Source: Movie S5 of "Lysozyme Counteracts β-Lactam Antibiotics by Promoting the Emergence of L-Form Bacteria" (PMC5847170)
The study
The authors grow several bacterial species in osmoprotective (isotonic) medium, expose them to antibiotics acting on the cell wall, with or without added wall-degrading enzymes, and film growth, shape and survival.

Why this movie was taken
It compares Staphylococcus aureus (strain RN4220, wild-type) with and without penicillin G (PenG), which targets the penicillin-binding proteins that assemble the wall. No wall-degrading enzyme is added. Exponentially growing walled cells were placed in a glass-bottom dish under a thin layer of isotonic sucrose medium (NB/MSM) with 0.2% agar, at 30°C. Left panel: no PenG. Right panel, labelled PenG: with PenG (dose not given in the movie legend; 200 µg/ml is the paper's usual dose). Phase contrast only, no fluorescent marker. One image every 5 min; the clock at top right runs from 0 to 495 min. Playback 7 frames per second. Scale bar (white, left panel) 5 µm.

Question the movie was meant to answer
How do the number, size, shape and phase-contrast appearance of S. aureus cells change over time in isotonic medium with and without PenG?

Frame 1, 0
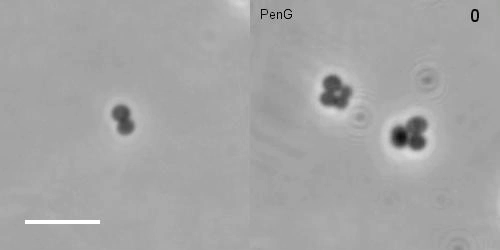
*Staphylococcus aureus* is a spherical coccus whose cytoplasm is held under turgor by a thick, cross-linked peptidoglycan wall. It is known from other work that the cell builds most new wall at a septum across its middle: FtsZ organises the division site, penicillin-binding proteins polymerise and cross-link the glycan strands there, and autolysins then help split the septum so two daughters pop apart, often still hinged together [PMC4999543]. Each division plane is perpendicular to the one before [PMC7427965], and with hinged daughters this gives irregular clusters. PenG acylates the transpeptidase sites of these PBPs, so new wall goes uncross-linked while the autolysins can keep cutting. In ordinary medium that usually ends in lysis. Here sucrose balances much of the osmotic pressure, so the experiment asks what a coccus does when wall assembly fails but bursting is not inevitable: stop, swell, die, or escape from its wall and grow as an L-form.

At time 0 both populations look intact and walled. The untreated pair are round, phase-dark cells about 1.2 µm across, joined at a narrow junction as recently divided sisters would be. The PenG cells form a group of four and a group of three, equally compact but more mixed in size: two cocci of the four are only about 0.8–0.9 µm across and still closely joined, perhaps newborn sisters. The darkest coccus in the trio is probably two cells stacked or a denser one. No drug effect is visible yet.

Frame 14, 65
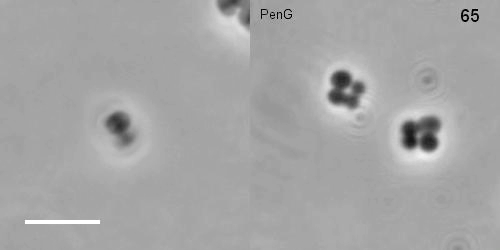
PenG has not lysed the cocci in the first hour; instead they keep growing for a while in walls that hardly expand. Both groups become darker in phase contrast, their summed darkness rising by about 30–40% and levelling off by about 45–60 min, so the cells have probably added dense cytoplasm. Diameters change much less: the largest of the four widens only slightly, while the palest coccus of the trio broadens by about a tenth. Continued synthesis behind failing wall cross-linking could explain this, although a small change of focus could add to it.

Cells in both groups also move apart. The darkest coccus of the trio lengthens and resolves into two lobes by about 20–30 min, which favours the earlier idea of two overlapping cells tipping into the focal plane. The two smallest cocci of the four shift from about 0.6 to 0.9 µm apart, centre to centre, mostly in the first half hour. Autolysins splitting a septum built before PenG acted could contribute in both places.

The untreated pair has not visibly divided either. One coccus enlarges to about 1.6 µm and shows a darker patch inside by the end, consistent with growth and an approaching division, while its sister has tilted out of focus, so its apparent fading is not evidence of death.

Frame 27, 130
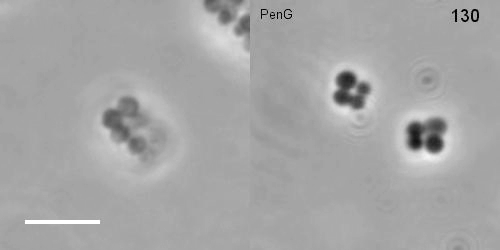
The untreated cocci have begun dividing while the PenG cocci stand still, so the medium supports growth and the block comes with the drug. Between 80 and 85 min the enlarged untreated coccus abruptly becomes two daughters, and its fainter sister, already elongated, resolves into two by 85–90. Each new pair lies roughly at right angles to the original pair's axis, matching the perpendicular successive division planes expected of *S. aureus*. Second lobes then appear beneath the upper daughters from about 110, giving at least six cells by 125–130, probably eight with those out of focus. If these are births, the interval is only about 30–40 min, but the lobes emerge gradually beneath other cells, so some may be hidden cocci sliding into view. The paler cells are probably being pushed out of the focal plane rather than lysing.

The PenG cocci neither divide, swell further nor lose density. Their early gain in darkness has therefore stopped, which weakens continued swelling. Blocked PBPs probably prevent septum completion, but how cytoplasmic growth is also halted is not visible here. Retained density shows they have not lysed, not that they remain viable.

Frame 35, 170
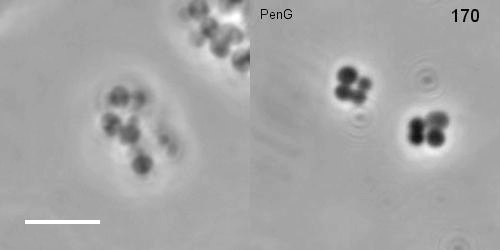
The untreated cocci keep growing and, rather than packing tightly, spread apart. From about 150 to 155 min the cluster opens abruptly, with gaps appearing between former neighbours, and by 170 it is about 5 µm long. Autolysins cutting the wall that joins sisters would let them come loose, and growth of cells above and below the focal plane probably pushes them through the soft agar. One previously faint coccus sharpens by 155 and shows two lobes by 165–170, probably a new division. Its return to focus supports displacement rather than lysis for that pale cell. About eight cells are now discernible, but others may be hidden, so this count cannot test the length of the cell cycle. The neighbouring untreated colony also expands into view.

The PenG cocci keep their number, sizes and phase-dark density. Between 130 and 135 the two-lobed pair steps about 0.1 µm away from the broad, pale coccus beside it and then holds there, without its own lobes separating further. A small roll in the agar or the yielding of a wall link would both do this. They are arrested but intact after nearly three hours, with no sign yet of lysis or L-form escape.

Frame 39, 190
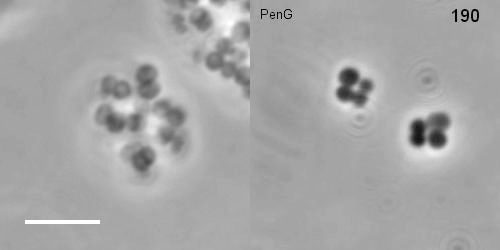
The untreated cocci complete another round of division, several of them within about 10 minutes. At 185 the two cocci at the edge of the cluster nearest the neighbouring colony show a dark band across the middle. The clearer one is already about 2.1 µm long and 1.6 µm wide, so the band may be a septum, its furrow, or the overlap of two nearly parted daughters. By 190 each has become a pair, and the clearer one has parted along the plane of its band. In other work, *S. aureus* daughters separate within milliseconds once the peripheral wall around a finished septum ruptures [PMC4999543], so a step between frames is expected. About 13 or 14 cocci are now visible, although some have returned to focus rather than just been born. If this round followed the one at 110–130, the cycle lasted about an hour, so the earlier 30–40 min interval probably included cells that came into view rather than being born.

The PenG cocci form no new daughters and keep their sizes and phase-dark density. Their arrest holds while untreated cells keep completing septa and separating.

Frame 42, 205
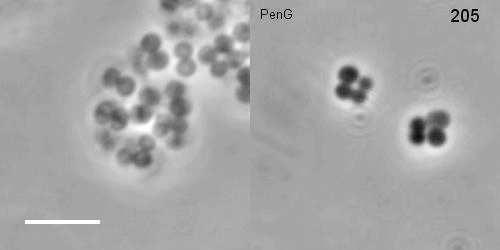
The untreated colony is spreading through the soft agar as well as multiplying, and its cocci move mostly as joined sister pairs. The pair born at the edge nearest the neighbouring colony shifts about 1.5 µm outward and turns roughly a quarter-turn by 195, then turns partly back by 200, while its two cocci stay attached. *S. aureus* has no flagella, so growing cells above or below probably pushed the pair, and autolysins may have cut its last links to the cluster.

About 20 cocci are now discernible, up from 13 or 14, but many came into view rather than being born. The pair between the colonies is a blur at 200 and sharp, already two full-sized cocci, at 205. The hidden layers I inferred earlier therefore contain intact cells, and this rise cannot be used to time the cycle.

The PenG cocci remain seven or eight, unchanged in size and density.

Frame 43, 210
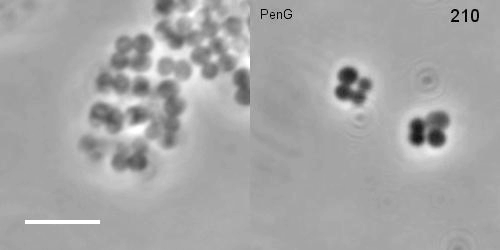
Growth is still rearranging the untreated colony faster than any division can be read from it, and the two colonies are now pressing together. At the cluster's top edge, a blurred pair behind a sharp pair swings into focus, and the four form a square. All four are already full-sized, so they were not born here. Two sister pairs side by side are what two successive perpendicular divisions would leave, though pushing could also have placed them together.

The pale pair between the colonies turns about a quarter-turn and stays joined, while cocci of the neighbouring colony crowd toward it. Not every contact holds: two touching cocci in the cluster's middle move from about 1.3 to 1.9 µm apart, centre to centre, leaving a clear gap. Autolysins probably cut the last shared wall, if they were sisters, and crowding pulled them apart. The lower one now looks elongated, from either tilt or early division.

The PenG cocci do not change, so their arrest holds.

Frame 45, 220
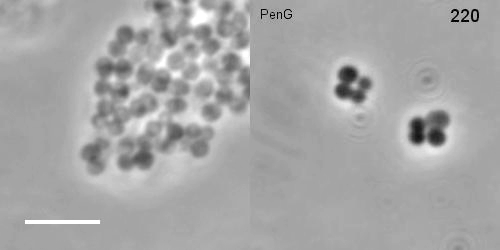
The two untreated colonies have met and merged into one raft, because growth and division in both keep pushing cocci into the remaining agar gap. At 215 a pair reaches into that gap from the neighbouring colony. By 220 the gap between the colonies is filled and several full-sized cocci occupy the rim below it. They probably slid in from the neighbour or rose from another layer, since five minutes is too short for them to have been born and grown.

The pale pair turns again but stays joined, so some sister links hold under this crowding. The square of four loosens, with two cocci still sharp and their partners pale, consistent with neighbours shouldering them out of focus. The elongated central coccus now shows two overlapping lobes. That favours division over simple tilt, though a second cell sliding over it would look similar.

The PenG cocci show no change in number, size or density, so none has resumed growth or lysed.

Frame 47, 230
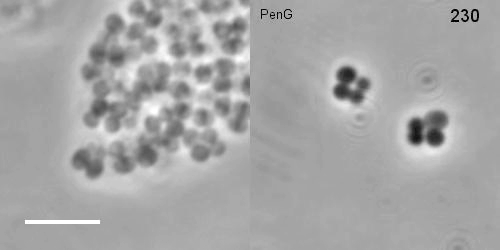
The merged untreated raft is now expanding outward from within. Cocci along its upper flank shift about 1 µm up and outward as joined pairs, while the pair at its lower corner moves outward and down and comes into sharper focus. Because these rim cells move in diverging directions, stage drift cannot explain it. Growth and division in the interior and hidden layers are probably pushing the rim into the soft agar. Lanes open inside the raft by 225 and partly persist at 230, as expected if cells slide past each other rather than staying bound by shared wall.

One large coccus near the merged border shows a dark band across its middle at 230, resembling those seen just before the 185–190 separations, so it may carry a septum. The two-lobed central coccus blurs, leaving its division unresolved.

The PenG cocci keep their number, size and density. Both groups shift together only slightly, so this is drift, and they remain arrested and unlysed.

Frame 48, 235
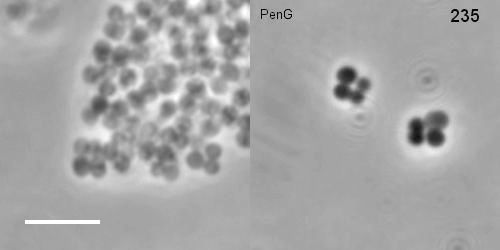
The untreated raft keeps rearranging mainly at its lower rim, where growth in the interior and hidden layers probably pushes cocci sideways into the agar and into focus. The corner pair turns roughly 25° and stays joined, while the faint cocci behind it sharpen, so a block of four now fills the corner. Their full size points to displacement rather than birth. The left flank stays almost in place, so expansion is locally uneven.

The large, dark rim coccus, about 1.4 µm across at 230, is gone as a single body, and a group of four cocci about 1.1 µm across lies near its place. It may have divided in this step, as at 185–190, but neighbours sliding in cannot be excluded. The banded coccus cannot be followed reliably through the reshuffling, so whether that band was a septum remains open.

The PenG cocci show no division, swelling or loss of density, so they remain arrested and unlysed at nearly four hours.

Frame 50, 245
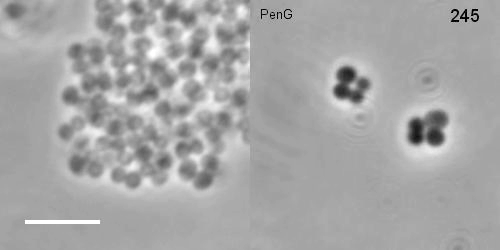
The untreated raft now expands mainly along its left flank, which had barely moved a step earlier. Growth inside and in hidden layers probably builds up pressure until the soft agar or the links between sisters give way locally. Around 240 a short row of joined cocci pushes out from the middle of this flank. By 245 the flank has advanced about 1–1.5 µm, filling much of the notch above the lower corner. The front pair at that corner stays joined and nearly in place, while the cocci behind it move or lose focus, so the block of four was probably not a fixed unit.

A full-sized coccus appears at the lower rim at 240, too large to be newborn, so it was probably displaced there. In the interior, a large coccus about 1.4 µm across shows a dark band at 235–240, a possible septum, but has not visibly parted by 245.

The PenG cocci keep their number, size and density, so their arrest without lysis continues.

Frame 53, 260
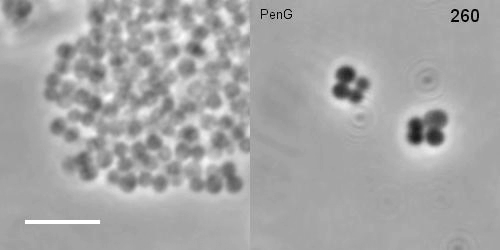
The untreated raft is spreading in bursts on two fronts, consistent with growth inside and in hidden layers building pressure until the agar or sister links yield. Most of the movement falls between 250 and 255: the upper left flank bulges about 1 µm outward, bringing a chain of joined cocci to its edge, then nearly stops. On the opposite side, a full-sized coccus emerges beside the lower rim's end pair at 250, and by 260 cocci fill much of the agar notch there. Both ends moving apart rules out drift.

The large banded coccus inside the raft still shows its midline at 250, then pales to a faint ring by 255–260 without visibly parting. Earlier pale cells came back into focus, so displacement is likelier than lysis, but its division stays unresolved.

The PenG cocci keep their number and size. The broadest is paler than its neighbours, but not progressively so, giving no evidence of gradual cytoplasmic loss over these 15 minutes.

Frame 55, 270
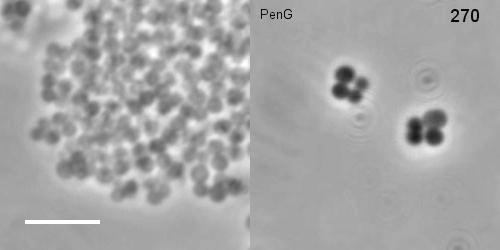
The untreated raft keeps advancing in uneven bursts, probably as growth-driven pressure overcomes the soft agar and the remaining sister links. Its lower rim moves outward by 265. The leading pair on the left flank then stays put until 265 and jumps about 1.3 µm outward by 270. Most of the raft, including the cocci just above the pair on the same flank, shifts the same way by only about 0.3–0.5 µm, part of which may be drift, so nearly 1 µm of the jump is local yielding.

The front of that pair changes too: its larger leading coccus is replaced by two smaller touching cocci, beside what is probably its sister. Division with rapid daughter separation fits this three-cell group, but a hidden coccus could have been dragged into focus by the same push. Inside the raft, another large coccus shows a dark midline band at 265, a possible septum, but reshuffling hides its fate.

The PenG cocci keep their number, size and density. The broadest coccus gets no paler, so nothing suggests progressive lysis, and there is no escape from the wall after four and a half hours.

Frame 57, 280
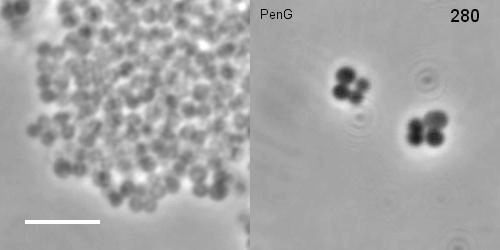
Growth keeps pushing the untreated raft outward, now on several fronts at once while the three-cell group that jumped outward by 270 nearly rests. At the lower rim, an overlapped body separates into two side-by-side cocci by 275. These then slide about 1 µm along the rim and outward by 280, still touching. Both are full-sized when they resolve, so tilting or sliding of existing cells explains them better than birth. Near the top, a joined pair moves into the agar notch facing a separate small group, and the upper left flank bulges about 0.6 µm, mostly after 275.

The three-cell group stays together and distinct. That fits recent sisters still joined but does not settle whether division made the third cell. Several bright gaps inside the raft narrow, probably because growing cocci are filling it and overlapping in depth.

The PenG cocci shift together only by slight drift and keep their number, size and density, so the arrest holds without lysis or L-form outgrowth.

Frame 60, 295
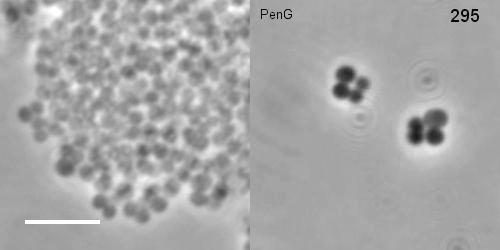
Growth pressure now distorts the untreated raft's rim unevenly, pushing some sister pairs out intact while working others loose. On the left flank, the three-cell group swings along the rim and compacts beside another coccus by 285. It then opens and moves about 0.8 µm outward by 290, and stops. Such a hinge-like turn is expected if cocci stay joined only by small patches of uncut wall. Since its cells regroup so readily, the group says less about a recent birth than I suggested.

At the lower corner, a touching pair holds until 290. By 295 its larger coccus stays put while its partner lies about 1.4 µm away, up from 1.1. Autolysins may have cut their last link. The rim's leading pair creeps outward throughout, whereas a full-sized pair beside it comes clear only by 295, probably by displacement.

The PenG cocci keep their number, size and density. Nearly five hours in, they neither grow visibly nor lyse.

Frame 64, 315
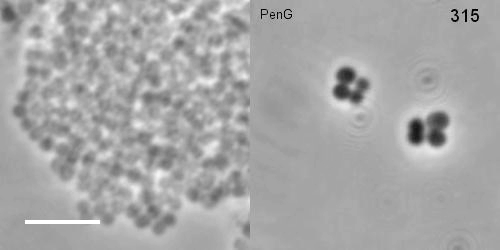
The trio's side of the PenG field rearranges more clearly than in the small step at 130–135, though no cell grows or divides. Between 300 and 305 the broadest coccus abruptly darkens and narrows from about 1.35 to 1.25 µm without moving away, as a cell coming closer to focus would. Between 305 and 310 the two-lobed pair and the other two cocci then separate by about 0.1 µm, leaving a bright gap. The pair looks darker and more compact at 310–315, as if tilting into greater overlap. Remaining autolysin activity may have cut a wall link, but passive tipping in soft agar is equally possible. The other group of four is unchanged, and no cell lyses or escapes its wall.

Growth keeps filling the untreated raft's edge: cocci close the notch below the former three-cell group by 300, making a continuous flank. A rim pair at the lower edge stacks into one dark body at 300, then reopens into two by 315. This shows that tilting alone can mimic division, so my earlier 235 and 270 division candidates remain weak.

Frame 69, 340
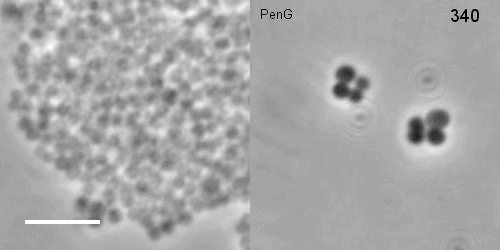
The PenG cocci stay arrested, and the change in the trio's side now looks mostly like passive tipping. By 320 the dark pair has already lost its extra darkness and the gap beside its lower lobe has narrowed again, while the upper lobe keeps its added distance from the broadest coccus. This partial reversal weakens my suggestion at 315 that autolysins had cut a wall link. The broadest coccus becomes paler and wider again, from about 1.23 to 1.28 µm, drifting back toward its look before 305. This is recovery from that brief darkening rather than swelling. The group of four is unchanged, with no lysis or L-form escape.

The untreated raft keeps spreading under growth pressure: cocci at the lower left rim sharpen and shift outward, mainly between 325 and 335. Inside, short rows come into view from 330, probably reflecting crowding and perhaps perpendicular divisions. Near the lower rim a body about 1.3 µm wide, larger than its neighbours, gains contrast from 320 without parting. It may be a coccus preparing to divide, or two stacked cells.

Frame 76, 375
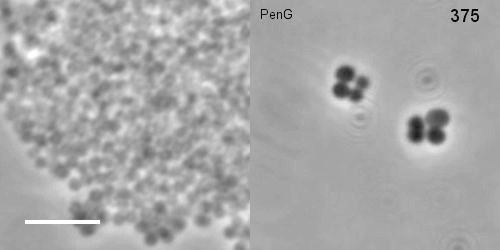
The untreated raft is probably thickening as well as widening, because growth in several layers finds little room left in the plane. Its interior loses clear cell outlines by 360 as cocci overlap in depth. This is not general defocus, since rim cocci stay sharp. The rim still advances unevenly. Near the lower right, cocci push about 1 µm into the agar notch, mainly between 345 and 360, and nearly reach the small separate group. The left flank moves out of view, while the lower left rim advances much less.

At the lower corner, the loose group compacts into a dark, overlapping cluster by 350, so local crowding can reverse earlier spreading. The large body near the lower rim loses its outline around 350 and cannot be followed, leaving division versus stacking unresolved.

The PenG cocci keep their number, density and arrangement. The broadest remains pale, with no clear further widening. After more than six hours, no coccus has visibly divided, lysed or escaped as an L-form; viability remains untested.

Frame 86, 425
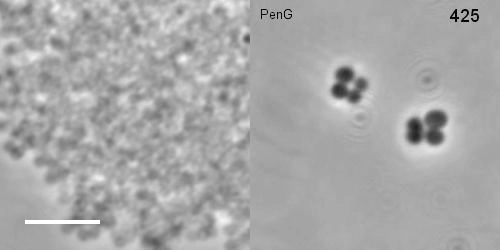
Growth keeps thickening and widening the untreated raft, and its advance is still intermittent. The left flank pushes about 1.5 µm outward, mostly between 385 and 400, then almost rests, while the rim just beside it barely moves. Along the lower rim, cocci fill the notch next to the corner cluster by about 400–410 and close much of the gap to the separate small group. The interior dissolves further into overlapping outlines, so neither divisions nor cell number can be read there, but its pattern changes less from frame to frame after about 410–420, so rearrangement may be starting to slow. Individual rim cocci remain phase-dark, with no sign of widespread lysis.

The PenG cocci neither multiply, lyse nor give rise to L-forms. The broadest one abruptly darkens by about half and narrows from 1.3 to under 1.2 µm at 385, then pales and broadens again within about 15 min, settling slightly darker than at 375. Its neighbours change little, so it probably tilted or shifted in depth, as it seems to have done at 305. This reversal argues that its earlier pallor and slight widening came from its position rather than from cytoplasmic loss or swelling. Seven hours of visible arrest still do not show whether these cells are viable.

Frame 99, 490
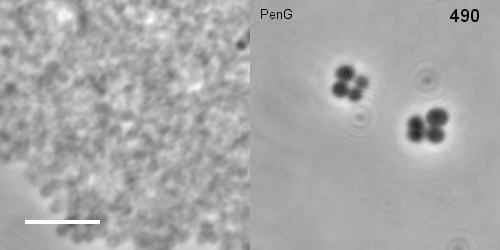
The untreated raft still spreads a little, but cell rearrangement in its interior slows steadily. The slowing continues a trend under way by about 420, and after about 460–470 the same bright gap and its surrounding cocci persist through 490. The pattern now mostly shifts back and forth as one block, which is stage drift. Crowded cells may have jammed, or growth may be slowing as nutrients or oxygen run down; more than an hour of gradual slowing makes a mere pause between bursts less likely. The lower left flank ends less than 1 µm farther out, with one small advance around 460–470, and cocci close the remaining bright notch along the lower rim.

The PenG cocci remain seven or eight and phase-dark, so more than eight hours of PBP inhibition brings neither visible lysis nor multiplication here. Since about 100 min their summed darkness has slipped by roughly a tenth to a sixth, and two of the group of four look about 0.1 µm narrower. That could be slow loss of material or slight defocus, but it is far from the collapse of a lysed cell. No L-form emerges, probably because their walls remain closed enough to confine the protoplast, though dormant and dead-but-intact cells would look alike.

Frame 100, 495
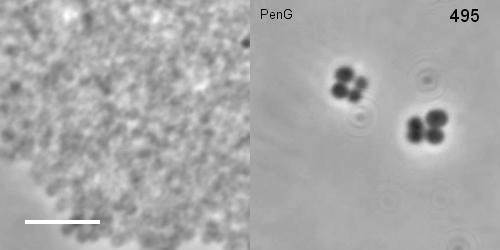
The untreated raft shows no resolvable growth or division in this last step. Its interior pattern, including the persistent bright gap and the cocci around it, moves about 0.3–0.4 µm as one block with the rim. That is drift, so the left edge has not retreated. The interior has now held its arrangement for about 25 minutes, the end of a gradual slowing that strengthens the case for jamming or slowed growth.

The PenG cocci also keep their number, size and density in this step. Over 495 minutes, untreated cells grew from a pair, joined by a neighbouring colony, into a layered raft, while seven or eight treated cells gained some density in the first hour and then stayed compact. Blocked PBPs probably stop septum completion, and the cocci's own autolysins apparently do not open the existing wall enough for lysis or L-form escape. In *B. subtilis*, L-form escape depends on residual wall synthesis that keeps autolysins working [PMC10272550], so PenG may curb the cutting as well as the building. A confining wall fits the study's companion movie, in which *S. aureus* given PenG plus the wall-cutting enzyme lysostaphin swells within about two hours and spreads as irregular bodies. That was another dish, so these particular cells could still be inactive or dead.

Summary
*Staphylococcus aureus* multiplies by building a septum with its penicillin-binding proteins (PBPs), then splitting it with help from autolysins. Untreated cocci did this after a delay: the first pair divided at about 80–90 min, gave probably eight cells by 130, and divided again around 185–190, with daughters parting within one 5-min step. Many stayed joined as pairs while growth pushed them through the soft agar. The colony merged with a neighbour by 220, spread in local bursts and became a layered raft whose interior rearranged less and less from about 420.

With PenG, the cocci became about 30–40% darker in total over the first hour with little widening, probably growing briefly inside their walls, and a dark body resolved into two lobes by 20–30 min, probably by tipping. After that the cocci only shifted and tilted, notably at 130–135, 300–310 and 385, and stayed compact and phase-dark. PenG probably blocked septum completion, while walls that still confined the cells, with sucrose support, probably prevented lysis and L-form escape. The movie shows the arrest, not these molecular steps.

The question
The movie answers clearly for number and overall fate, partly for size and density. Untreated cocci rose from two to about eight (130), 13–14 (190) and 20 discernible (205), the last helped by cells coming into focus; by 245–495 they were an uncountable raft. They stayed round, roughly 1.1–1.6 µm across and phase-dark where resolvable. PenG cocci numbered seven or eight from 0 to 495, still rounded at about 0.8–1.3 µm, with no visible division, lysis or L-form. Their darkness rose until about 60 min, then slipped by roughly a tenth to a sixth by the end; focus or tilt confounds these size and density changes. Two small clusters cannot exclude rare outcomes, and viability is untested.

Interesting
1. PenG cocci gain density before they stop: in the group of four the two largest are clearly darker by 65 than at 0, while the smallest two change less. Mass may have accumulated for about an hour behind a wall that could not expand, perhaps unevenly by cell-cycle stage at exposure. The darkening is measurable; its meaning is less certain, since focus alters phase density. Quantitative phase imaging with a fluorescent wall label could test it.

2. Arrested cocci keep dense bodies for over eight hours. The persistence is certain; whether they are dormant, slowly metabolising or dead is not. In the study's companion movie, *S. aureus* given PenG plus lysostaphin swells and spreads as irregular bodies, so PenG alone need not stop growth once the wall is cut. Washing out PenG, or adding lysostaphin to already arrested cells, with membrane-potential and permeability dyes, would show whether these cells can still grow.

3. The untreated raft advances in local bursts (notably 240–270 and 385–400), with some sister pairs staying joined, then slows inside after about 420. Pressure may build until agar or residual wall links yield, and crowding or starvation may end it. I am confident of the bursts and the slowing, less of the causes. Autolysin mutants (*atl*, *sle1*) and different agar stiffnesses, imaged in three dimensions, could separate them.

